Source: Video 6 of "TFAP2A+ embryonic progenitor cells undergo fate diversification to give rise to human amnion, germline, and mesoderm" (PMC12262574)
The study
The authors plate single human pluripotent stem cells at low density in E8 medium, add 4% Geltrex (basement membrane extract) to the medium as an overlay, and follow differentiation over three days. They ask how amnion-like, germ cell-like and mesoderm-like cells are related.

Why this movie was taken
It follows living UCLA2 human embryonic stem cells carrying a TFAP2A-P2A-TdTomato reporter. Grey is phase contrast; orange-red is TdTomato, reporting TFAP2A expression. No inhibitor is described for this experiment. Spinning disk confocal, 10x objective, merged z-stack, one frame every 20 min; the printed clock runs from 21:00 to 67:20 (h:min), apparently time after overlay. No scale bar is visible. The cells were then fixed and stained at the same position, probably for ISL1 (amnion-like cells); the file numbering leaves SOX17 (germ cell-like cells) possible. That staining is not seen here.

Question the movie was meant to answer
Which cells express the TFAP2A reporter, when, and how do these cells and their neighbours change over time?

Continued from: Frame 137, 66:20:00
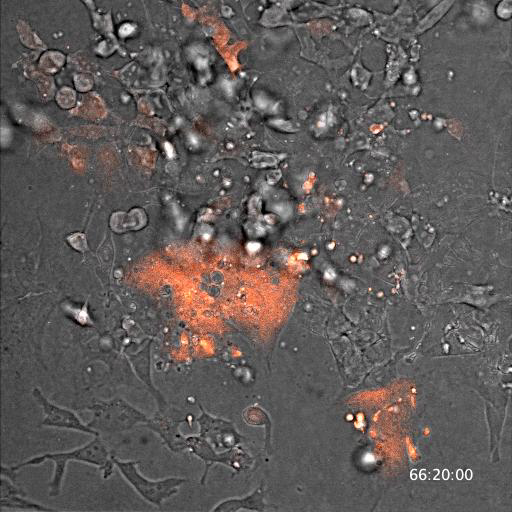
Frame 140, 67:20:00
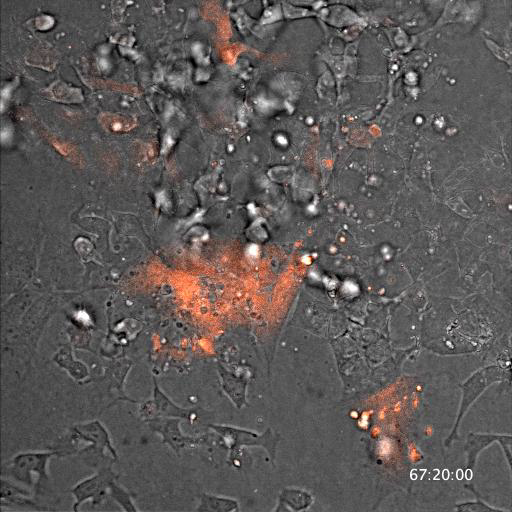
By the end of the movie, the strongly TdTomato-positive cells form a flat, vacuolated patch, surrounded by dispersed cells with little or no reporter. Vacuoles in the patch break into smaller, scattered compartments, probably by membrane fission, without collapse of the cytoplasm. Its lower edge draws back while an angular negative cell comes into view beneath it.

The cleaving negative cell on the left has re-spread by 67:00, confirming mitosis. In the cord core, apposed negative ovals at 67:00, probably daughters, flatten by 67:20. Weakly positive left-arm cells lose their rounded shapes and spread apart, while the bright cell at the top gathers itself and then sends out a side process. The detached positive group narrows among persistent reporter-filled bodies, and its summed signal at 66:40 is about 40% below that at 63:40; loss of part of the group is likely, although the whole field also dims late, so focus or bleaching may contribute.

TFAP2A reporter level therefore does not dictate division, movement or death. The flat positive patch fits an amnion-like state, since amnion-like cells in other stem cell models become squamous (PMC11272160), and the spindle-shaped negative cells a mesoderm-like one, but marker staining must decide.

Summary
Human pluripotent cells under a basement membrane overlay activate TFAP2A unevenly, then diverge in shape while losing group cohesion. At 21:00, strong, faint and undetectable TdTomato cells share thin chains. By 33:00 the cells have drawn these chains into a continuous cord, probably by actomyosin tension across junctions. Reporter output rises in dim left-arm and right-arm-tip cells from about 40:00 to 44:40, while an already bright detached cell hardly changes, so activation is asynchronous.

From about 43:00, cells spread and leave the cord, and by 54:20 it is breaking into patches and individuals. Cells at all reporter levels divide throughout: bright cells at 24:20-24:40, 31:20-31:40, 45:20-45:40 and 46:40-47:00, negative cells at 37:20-37:40 and 51:00-51:40. Cells with and without reporter also die.

Strongly positive cells join into a mass by 55:20, vacuolate by 59:20 and form a flat patch by 67:20. Many surrounding cells with little or no reporter become spindle-shaped or stellate. Elsewhere, a basement membrane overlay given with BMP4 raised BMP/SMAD signalling and TFAP2A (PMC10326346); whether BMP or integrin signalling drives these choices was not tested here.

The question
The movie answers this partly. A subset expresses TFAP2A before 21:00, so onset in the first positive cells is missed. Others, chiefly in the left arm and right-arm tip, brighten later (44:40). The two lower tip daughters dim after division and then regain about three times their signal between 48:00 and 54:20, so a dim cell has not necessarily left the route. Position does not predict expression: positive cells lie mid-chain and at ends, while the detached positive cells keep negative neighbours through 61:00.

The brightest cells mostly become broad and flat (54:20, 61:00, 67:20); many negative cells become spindle-shaped and disperse. Intermediate cells remain mixed. In related cultures, TFAP2A-positive progenitors give germ cell-like, amnion-like and mesoderm-like cells (PMC10326346), so the reporter alone cannot name a fate. Crowding prevents complete lineages, stable TdTomato hides switching off, and identity needs the endpoint staining. All reporter signal falls after about 63:00, when focus or bleaching may contribute.

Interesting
1. Left-arm cells, broadly positive at 44:40, give way to many dim or negative cells by 61:00. From 47:40 to 61:00 the moderately bright area halves, but summed signal there falls only by about a sixth. That favours dilution by division and spreading, without excluding TFAP2A switching off in some descendants or mixing with incoming negative cells. Confidence is moderate for dilution, low for switching off. Test with a destabilised reporter, a permanent TFAP2A lineage label and nuclear tracking.

2. Strongly positive cells form large reporter-excluding vacuoles (61:00) that later become smaller and scattered (67:20). This could be macropinocytosis or endosomal swelling during amnion-like maturation, or stress. I am fairly confident of vacuoles, not of their cause. Test with fluid-phase dextran, LAMP1 or Rab markers, PIKfyve activation and lower light dose.

3. Two right-arm sisters, newly formed at 61:00, both fragment by 61:40. Shared mitotic damage or inherited death signalling could explain this, but it is one pair, and other positive daughters survived. I am fairly confident of death, not of mechanism. Test with live caspase and chromosome reporters, comparing sister fates across TFAP2A levels and illumination doses.

